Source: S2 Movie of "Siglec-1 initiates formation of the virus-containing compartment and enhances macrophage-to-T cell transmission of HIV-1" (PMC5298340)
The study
HIV-1-infected macrophages contain virus in an apparent internal compartment, the virus-containing compartment. The authors study how it forms, and test what the surface lectin Siglec-1 and gangliosides on the particle envelope do in it, using human monocyte-derived macrophages grown from donor blood.

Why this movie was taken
It accompanies a fixed-cell time course and follows individual living macrophages given non-infectious HIV-1 virus-like particles from outside. Green is Gag-EGFP, carried by the particles, which lack the viral envelope protein. Blue is Hoechst-33342 (nuclei). Grey appears to be transmitted light showing cell outlines; the paper does not say so. One panel, two macrophages, one above the other. Confocal, 40x water objective, 37°C, 5% CO2; stacks of 8–12 planes 1 µm apart were taken every 2.5 min, and a single plane is shown. The printed clock runs from 0.0 to 6.9 h. Scale bar 20 µm. Siglec-1 is not labelled here.

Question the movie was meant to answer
What happens over time to virus-like particles added to living macrophages, where are they relative to the cells, and how quickly does anything change?

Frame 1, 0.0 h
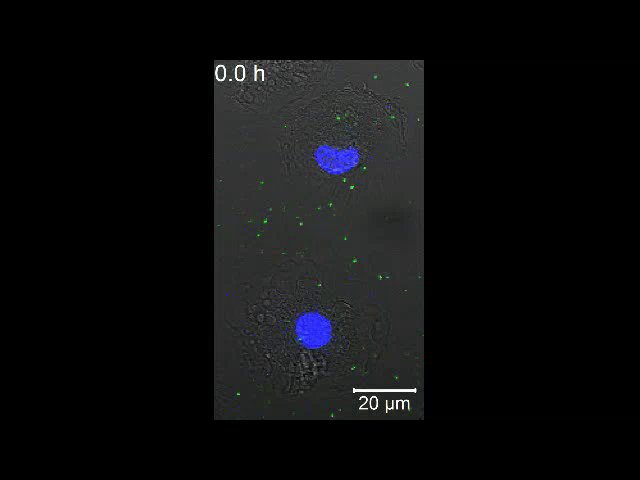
Macrophages normally sample their surroundings by ruffling, endocytosis and phagocytosis, and here two donor-derived cells meet Gag-EGFP particles supplied from outside. Gag is the structural protein that forms the HIV-1 particle shell, wrapped in membrane taken from the producer cell. Without the viral envelope protein, these particles cannot use CD4 and a coreceptor to fuse. In other work, mainly on dendritic cells, Siglec-1 captures such particles by binding sialylated gangliosides such as GM3 in their membrane; whether it acts here cannot be seen, since it is unlabelled. Because the particles are non-infectious, a bright Gag pool appearing later should reflect gathering of delivered particles, not new viral synthesis. The experiment therefore asks whether uptake alone can build something like a virus-containing compartment.

At the start, no such compartment is evident. Gag-EGFP lies in small, separate puncta, each probably one or a few particles, many of them in the space between the cells. Only a few overlie either macrophage, and one plane cannot say whether these are bound or internalised. Both cells are broadly spread, the upper with an indented nucleus typical of the monocyte lineage, the lower with a round nucleus and granular, vesicle-rich cytoplasm, consistent with active endocytic cells.

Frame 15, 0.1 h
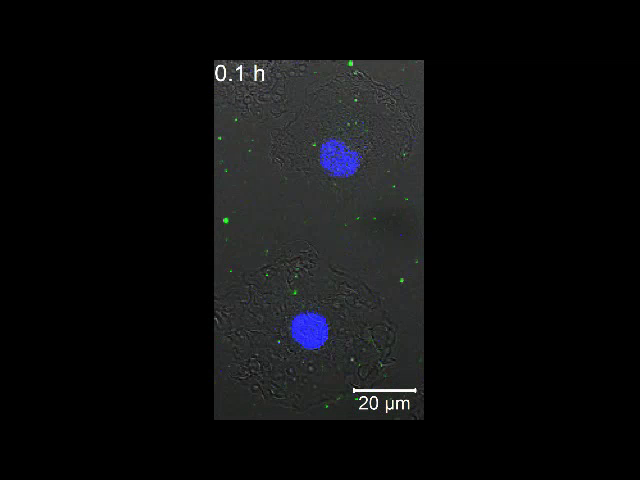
The macrophages are exploring actively, but have not yet gathered the particles. Most Gag-EGFP puncta appear at new positions at each time point, so they are probably still drifting in the medium. A particle of about 0.15 µm could diffuse tens of micrometres in 2.5 min and leave the thin optical plane. The fewer puncta between the cells therefore cannot be read as uptake. A particle held by a receptor should stay put or move with the membrane, and none does so convincingly.

The cell margins change much faster. The lower macrophage remodels its edge into folds, now with a crumpled patch facing its neighbour, and the upper cell's margin folds beside its nucleus. This looks like actin-driven ruffling, which could increase particle encounters and fluid uptake. The upper nucleus becomes more compact in outline, probably by turning or deforming. Faint dots recur above it, perhaps early endocytosed Gag or autofluorescent vesicles, but no compartment has formed.

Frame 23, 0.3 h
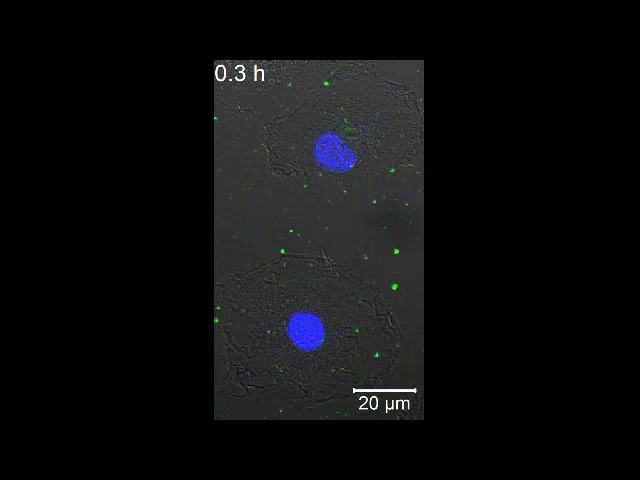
The upper macrophage may be starting to hold Gag-EGFP, while most particles remain in transit. Faint puncta persist in the cytoplasm just above its nucleus through successive time points, ending as a small, loose group with a short streak, whereas puncta between the cells keep changing position and number. That contrast favours material carried by the cell, probably in endosomes or on the overlying membrane. Autofluorescence remains possible because the dots were there almost from the start, and their signal does not build up steadily. The lower macrophage shows no such retention: bright puncta appear beside its nucleus, then are gone from those sites, as expected if they drift past or leave the plane.

The lower cell's crumpled patch flattens within minutes and new folds form along other edges, so its ruffling is transient and shifts around the margin. A rounded outline near its edge also comes and goes, perhaps a circular ruffle or macropinosome, but no Gag visibly enters through it. Neither cell has a compact Gag compartment.

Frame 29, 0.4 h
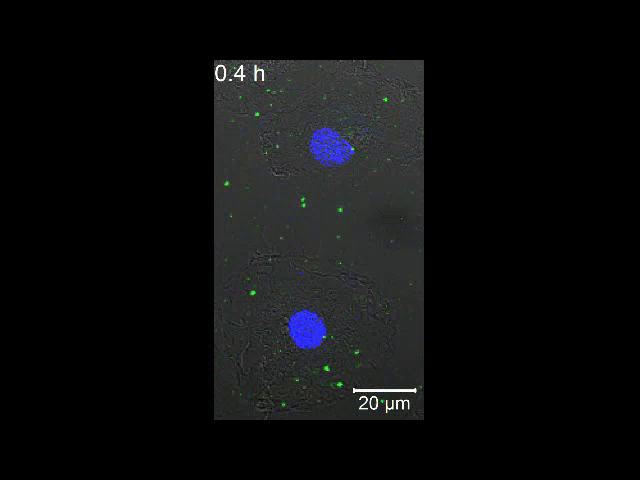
The upper macrophage now offers a better candidate for a retained particle. A Gag-EGFP punctum at the rim of its nucleus is faint at first, then brighter, and stays beside the rim as the nucleus shifts and turns by a few micrometres. A freely diffusing particle would not be expected to do this, so it is probably in a perinuclear endosome or on membrane above it. Its brightening may only mean that it moved into the optical plane. The loose group above the nucleus, by contrast, fades and scatters, which weakens the earlier suggestion that Gag was collecting there.

The lower macrophage has several bright puncta over its cytoplasm below the nucleus, but they were absent one time point earlier and could still be passing particles; a fainter dot at its nuclear rim may be recurring. Its margin smooths, then folds again toward its neighbour, so ruffling continues. Neither cell has a compartment.

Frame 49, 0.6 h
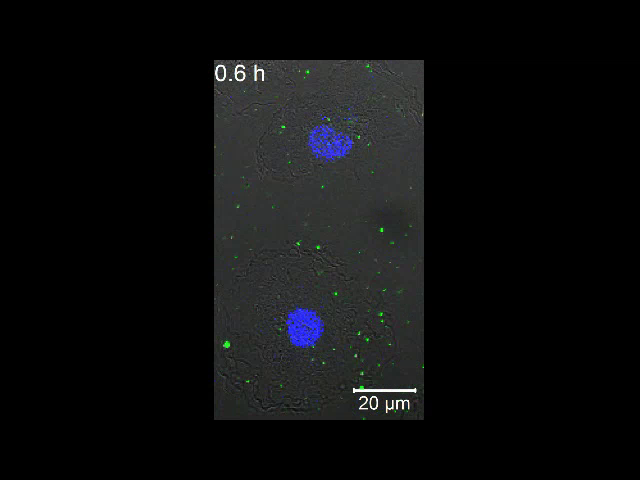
The upper macrophage now holds Gag-EGFP more convincingly. One punctum stays within a few micrometres of the nuclear edge across successive time points and drifts with the nucleus, while a fainter companion nearer the indentation persists for most of the interval. Diffusing particles would not keep such positions, so these are probably in perinuclear endosomes, or bound to membrane above them. Faint Hoechst-channel specks scatter through the same cytoplasm, so some of the weaker dots may be autofluorescent vesicles or acidic organelles that take up dye. The retained signal does not grow steadily, so gathering has barely begun.

The lower macrophage retains little by comparison. The bright puncta below its nucleus are gone, and those now over the opposite flank, like a large one near its margin, are new, so they are probably passing particles or clumps. Both cells keep refolding their edges, and the upper nucleus becomes more clearly lobed, but neither cell has a compact Gag compartment.

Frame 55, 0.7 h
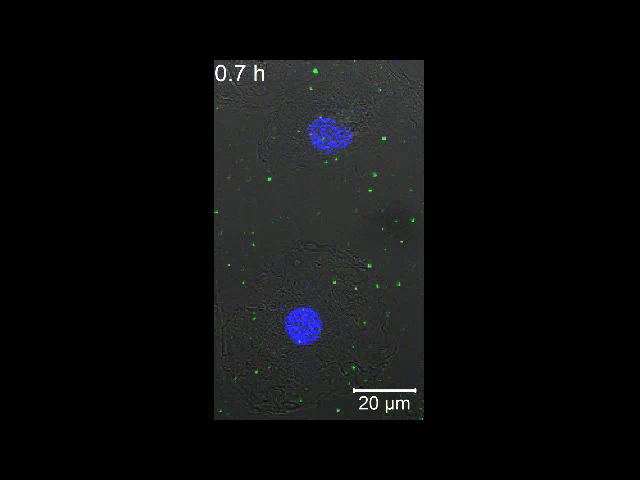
The upper macrophage still carries a little Gag-EGFP around its nucleus, but it does not yet gather it into one pool. As its nucleus shifts by about 2–3 µm, a small dot overlying it keeps nearly the same relative position, and a pair just beneath the nucleus roughly follows. This fits perinuclear endosomes or particles on overlying membrane. The punctum held beside the nucleus earlier is no longer seen there; it may have been carried out of this plane, so its loss does not show release or degradation.

Free particles behave differently: a group of bright puncta appears between the cells at one time point and is gone at the next. The lower macrophage's large marginal clump also disappears, supporting a passing aggregate. A bright Gag clump lies on the edge of its nucleus for only one time point, so it too was probably passing over the cell, not held by it. Both cells keep rearranging their folds, but visible ruffling still produces no matching Gag accumulation.

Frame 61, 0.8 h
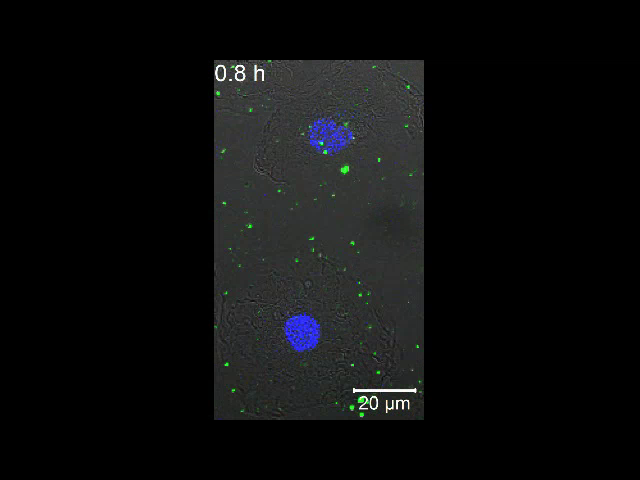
The upper macrophage strengthens the case for retained Gag-EGFP. The small dot overlying its nucleus brightens and keeps nearly the same place on it through the interval, joined at the end by a second at the lower nuclear rim. Faint dots also recur around the rim and indentation. This fits perinuclear endosomes or particles on membrane above the nucleus, but movement into the optical plane could also explain the brightening. The large Gag clump just beneath the nucleus appears in one step, too abruptly for gradual gathering, so it is probably a drifting aggregate unless it stays.

The lower macrophage shows inward vesicle traffic: what seems to be one round vesicle, about 2–3 µm across, moves from near its margin about 4 µm closer to the nucleus in roughly 5 min. It may be a macropinosome carried along microtubules. Gag dots lie beside it briefly but do not follow it. New puncta near the flank could be surface-bound or passing; persistence must decide.

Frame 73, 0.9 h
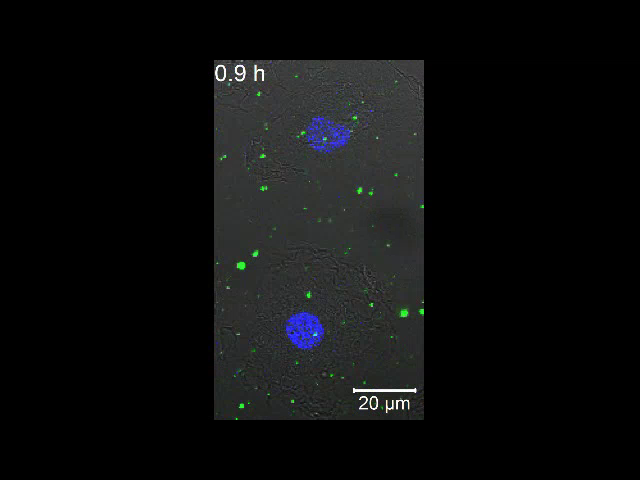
The upper macrophage now retains Gag-EGFP at several sites around its nucleus, the clearest sign yet that particles are being held. A punctum overlying the nucleus persists, with a close partner until the last time point, while others recur at the rim facing the cell's ruffling margin and at the opposite, indented edge. These fit particles in slow-moving perinuclear endosomes or on overlying membrane, but they stay separate, with no single compartment.

Its distant margin changes from a sharp fold to a broad crumpled patch, probably as actin rearranges. Gag puncta recur over this patch at the last three time points, shifting by a few micrometres, so the ruffle may be catching particles, although repeated passers-by remain possible. The clump beneath the nucleus did not stay in place, supporting a drifting aggregate.

The lower macrophage refolds its edge facing its neighbour, and its round vesicle can no longer be followed. New puncta over and beside its nucleus appear only at the end, so retention is unproven.

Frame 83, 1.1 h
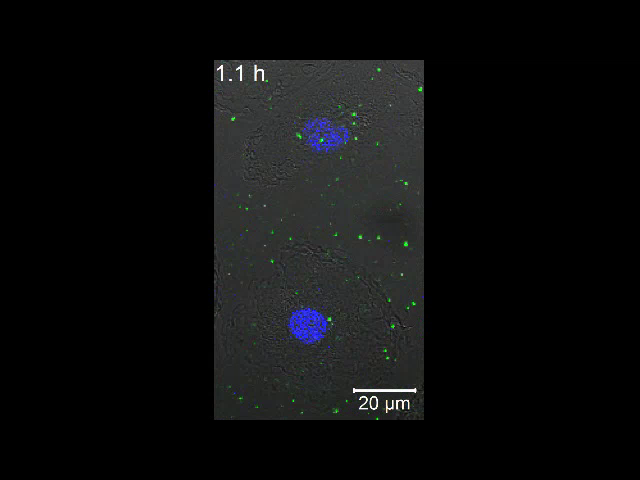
The upper macrophage keeps its Gag-EGFP through this interval. Puncta overlying its nucleus, at the rim and near the indentation hold their places for about 7 min, with more small dots near the indentation by the end. This strengthens the case for binding or endosomal retention, though the sites remain separate. Its crumpled margin loses its Gag dots in one step as the ruffle becomes a rounded fold, weakening my suggestion that the ruffle was catching particles.

The lower macrophage gives its first good sign of carrying Gag inward. What looks like one punctum moves from about 6 µm away from the nuclear edge to 4, then 2, then almost against it, brightening at the end. This stepwise approach fits an endosome pulled along microtubules by dynein, although successive different particles cannot be excluded. Its flank smooths and extends a thin spike with Gag at its tip, then a dot at its base, perhaps particles held on membrane. Large clumps elsewhere come and go, consistent with drift, and no compartment exists yet.

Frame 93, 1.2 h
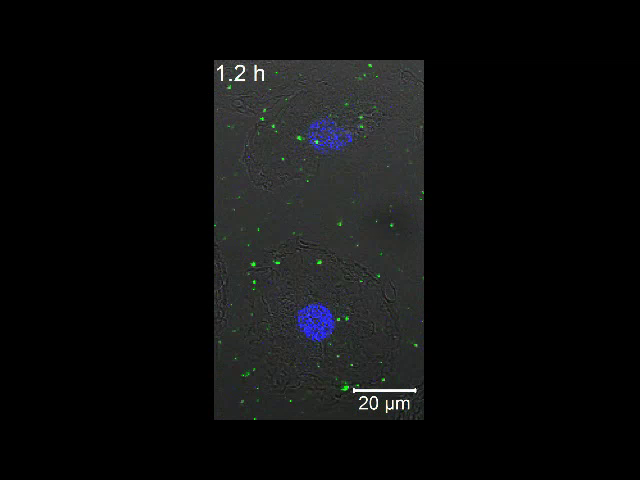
The lower macrophage now holds Gag-EGFP beside its nucleus. The punctum that had approached the rim remains within about 1–2 µm of it, and a second joins it about 4 µm from the rim. The pair persists across the last two time points as the nucleus shifts slightly, and the outer dot brightens. This fits slow endosomes in the perinuclear region, though the second could have entered from another plane. The flank spike retracts and its Gag dots are lost, so my suggestion that they were membrane-held is weaker.

The upper macrophage keeps its main sites: a punctum over the nucleus, one off the rim facing its ruffling margin, and a pair near the indentation. The overlying punctum slides a few micrometres toward the rim relative to the nucleus, so it is carried separately, probably in a vesicle or on overlying membrane. A cluster beneath the nucleus lasts only one time point, as expected of passing particles. Both cells keep refolding their edges, but Gag remains in scattered dots, not one compartment.

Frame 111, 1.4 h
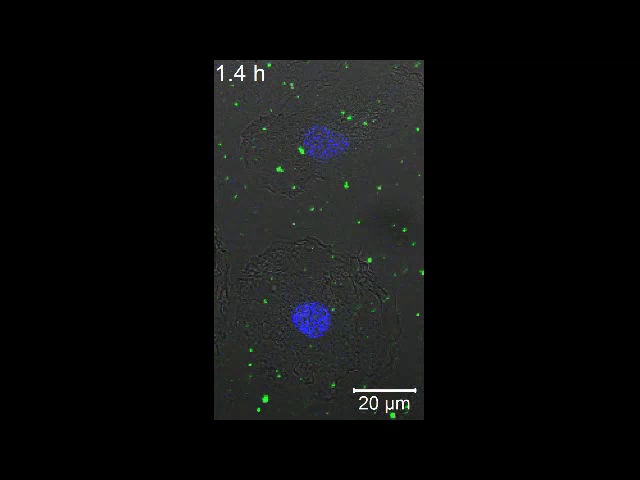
The upper macrophage now begins to concentrate its Gag-EGFP. The punctum that had been sliding over the nucleus continues to the rim, meets the one held just outside it, and within about 7 min the two become a single brighter focus. This focus then stays at the rim for the remaining time points, following the nucleus as it shifts by 2–3 µm. Two particle-carrying endosomes have probably met and docked or fused, perhaps drawn together along microtubules, though joining on overlying membrane remains possible and light microscopy cannot show whether they share one lumen. It is the first visible step from scattered dots toward a larger pool, but still far from an extensive compartment. Separate dots persist near the indentation.

The lower macrophage keeps its rim punctum, which dims and ends slightly further along the rim. Its outer partner fades early, so that site was not stably held, or left the plane. A large clump beside them lasts one time point, consistent with drift.

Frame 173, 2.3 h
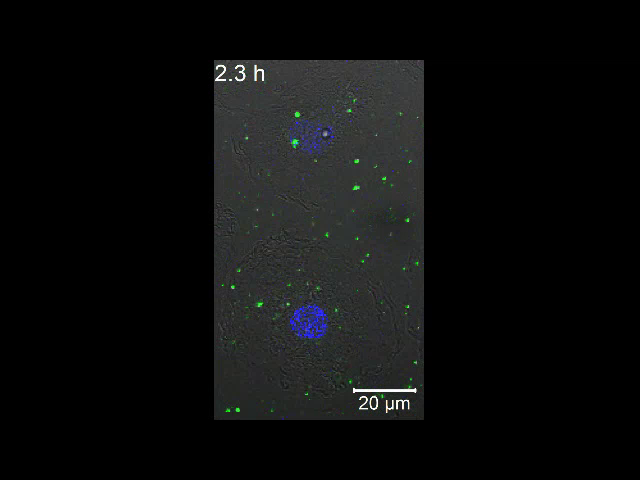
The upper macrophage now delivers a second Gag-EGFP focus around its nucleus while keeping the first. A dot near the indentation stays put until about 1.9 h, stretches into a streak nearly 4 µm long around 2.0–2.1 h, then rounds up and travels along the nuclear margin to within about 9 µm of the retained focus by 2.3 h. It covers about 11 µm at roughly 0.4 µm per minute, too orderly for free diffusion. The streak could be a tubule or two dots close together; in other macrophages, particles enter in tubules that move toward the cell centre (PMC11925468). The first focus weakens and fragments around 2.1 h, then brightens over the nuclear edge. Hoechst signal falls in both nuclei, by about 60% here and 40% in the lower cell, so bleaching or dye loss contributes. A refractile body, perhaps debris or a phagosome, rests against the first focus at 1.8–1.9 h, then passes the moving dot and crosses the nucleus without taking either away.

The lower macrophage smooths its crumpled patch into an arc by 2.0 h, then refolds it. Gag recurs at its nuclear rim from 1.7 to 2.1 h. Many puncta appear nearby at 2.1 h and largely disperse, but one brighter flank clump, about 10 µm outside the nucleus, lasts over the final three time points. Neither cell has an extensive compartment.

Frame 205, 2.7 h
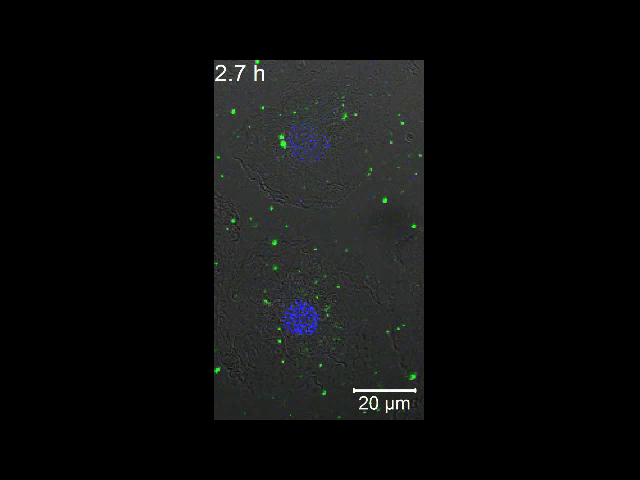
The upper macrophage visibly gathers its Gag-EGFP. The focus that travelled around the nucleus closes on the retained one, from about 9 µm at the start to 4–5 µm by 2.4 h and about 3 µm by 2.5 h, and the two then stay paired against the nuclear rim. The approach is steady at roughly 0.5 µm per minute, much slower than an uninterrupted run by a microtubule motor, which is usually near 1 µm per second. It therefore fits stop-and-go carriage of endosomes, perhaps by dynein, or slow flow of membrane carrying particles. The foci do not fully merge, so this is still a small pool. Dots also recur near the indentation. The refractile body leaves the nuclear region without joining the Gag.

The lower macrophage now holds Gag more firmly. A bright flank clump persists to about 2.5 h, joined by a partner, and what may be the same material lies dimmer and several micrometres closer to the nucleus by 2.6 h. More dots recur along the opposite rim, but remain dispersed. Both margins keep refolding, the upper cell's into a long arc.

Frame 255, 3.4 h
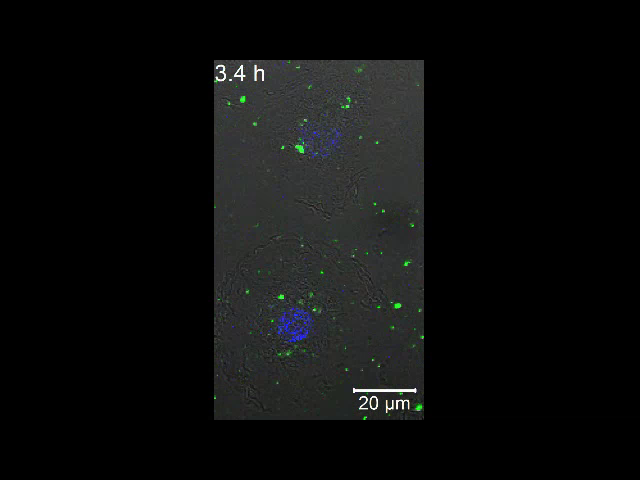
Both macrophages now hold Gag-EGFP next to their nuclei, and retention, more than growth, is what is established. In the upper cell the two paired foci press into one compact spot by 2.9 h, separate again at 3.0–3.1 h, and by 3.4 h form a larger clump with small satellites. The pool follows the nucleus as it shifts about 4 µm. Merging that reverses fits clustered, docked endosomes or connected membrane pockets better than complete fusion, though movement through the optical plane could also alter the shape. A second small group near the indentation lasts throughout without joining it.

The lower cell retains Gag just as clearly. A focus 3–5 µm from the nuclear rim persists from 2.9 h and is paired at 3.0–3.2 h. Fainter dots recur on the other side of that rim, and a dim haze beneath the nucleus becomes a row of dots, perhaps endosomes entering the plane. Both margins keep remodelling; neither cell has an extensive compartment.

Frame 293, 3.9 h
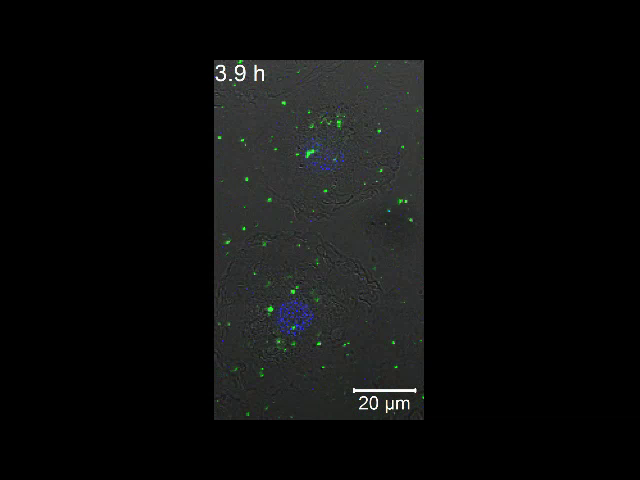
Both macrophages hold and rearrange their Gag-EGFP near the nucleus. The upper cell's main pool stays at the same side of the nucleus throughout, stretching along the rim by 3.8 h and then appearing as a bent bar partly over the nucleus at 3.9 h. A pool that deforms without dispersing fits clustered endosomes or connected membrane pockets, although rotation through the optical plane could also alter its outline. The group near the indentation blurs around 3.5–3.6 h, then reappears as a broader cluster of dots, perhaps from new arrivals or endosomes re-entering the plane.

The lower cell's bright focus moves from about 4 µm outside the nucleus to its rim within about 10 min, by 3.5 h, stays there or over the edge for roughly another 15 min, then lies about 2 µm off it from 3.8 h. This fits an endosome moving both ways along microtubules, probably by dynein and kinesin. A second focus likewise dwells at the rim and then lies farther out, while the dim group on the other side persists. Its sites remain separate, so neither macrophage has an extensive compartment.

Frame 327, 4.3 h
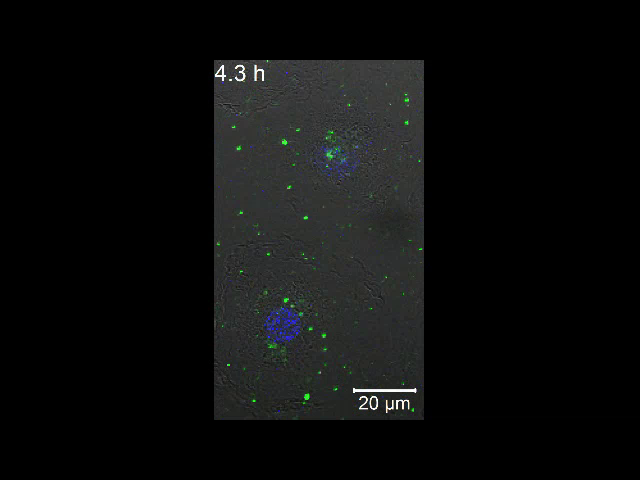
The upper macrophage now draws its two separate Gag-EGFP pools toward each other. The group near the indentation lies roughly 12 µm from the main pool at first, about 9–10 µm from 4.0 to 4.2 h, and about 6 µm at the end. The main pool stays a bar over the nucleus until 4.2 h, then becomes a blunter clump with hazy satellites. This probably reflects endosomes or membrane pockets collecting in one perinuclear area, although nuclear rotation or tilting could also shorten the distance. A single dot had already come from the indentation side by 2.5 h, so this looks like the same gathering on a larger scale, though the groups have not fused.

The lower macrophage carries Gag along as its nucleus moves about 4 µm. A pair of foci keeps about 2–3 µm off the rim throughout, while a dim neighbouring group sharpens into dots and reaches the rim. The brightest focus stays within 1–2 µm of the rim until 4.0 h, then cannot be followed, perhaps having left the plane. Gag therefore remains distributed around this nucleus, not in one compartment.

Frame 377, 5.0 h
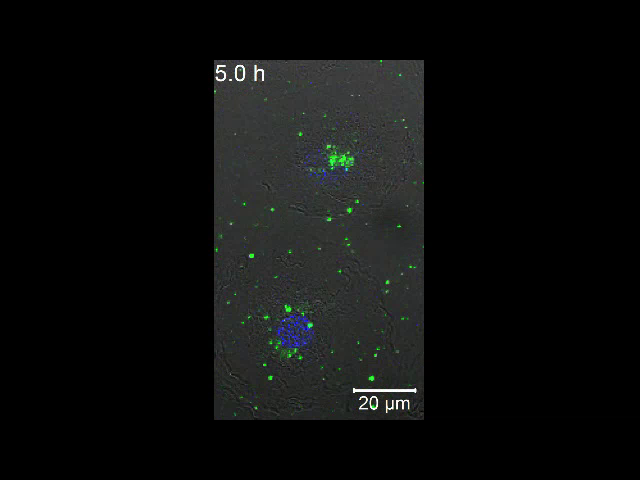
The upper macrophage now assembles its Gag-EGFP into one dense perinuclear cluster, its largest so far. By 4.5 h the two former pools can no longer be told apart, only a tight knot of bright foci. This spreads along the nuclear edge at 4.8–4.9 h, then fills out by 5.0 h to about 8 by 5 µm, partly over the faint nucleus. Discrete dots remain inside it, so these are probably clustered endosomes or connected membrane pockets, not one fused lumen. The perinuclear Gag signal roughly triples in this interval, which suggests continued delivery, although rotation into this plane may contribute. Whether this pool is sealed or open to the surface cannot be seen.

The lower macrophage keeps its Gag at several sites around the nucleus, along the rim facing its neighbour and in a hazy group opposite, while the nucleus shifts about 4 µm. The hazy group resolves into a row of dots, and a separate focus reaches the rim by 4.9 h and then overlaps the nucleus. Its perinuclear signal also nearly triples and ends at about 70% of the upper cell's in this plane. So it takes up Gag at a similar pace but does not pull it together.

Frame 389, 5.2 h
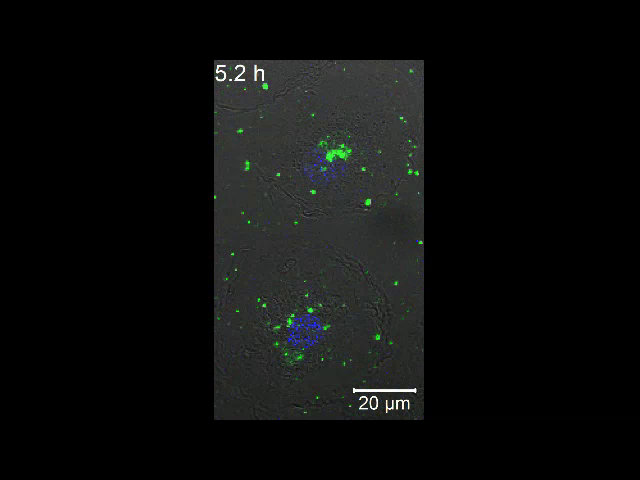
The upper macrophage keeps its dense Gag-EGFP cluster against the nucleus but does not clearly enlarge it over about 10 min. Its core tightens into an uneven bar about 8 µm long, with a fringe of smaller dots on the side away from the nucleus. This fits endosomes or connected membrane pockets rearranging within a held pool, with smaller carriers perhaps still joining, although a shift in the optical plane could also change the outline.

The lower macrophage rearranges its Gag around the nucleus as the nucleus moves about 3 µm. One focus stretches by 5.1 h, then lies against the rim, having slid roughly 5 µm around it, probably by microtubule transport. Another overlaps the opposite nuclear edge until 5.1 h, then sits just outside. The hazy material between them resolves into dots, while the far-side group stays put. Gag still occupies several perinuclear sites and has not converged. Both margins keep refolding.

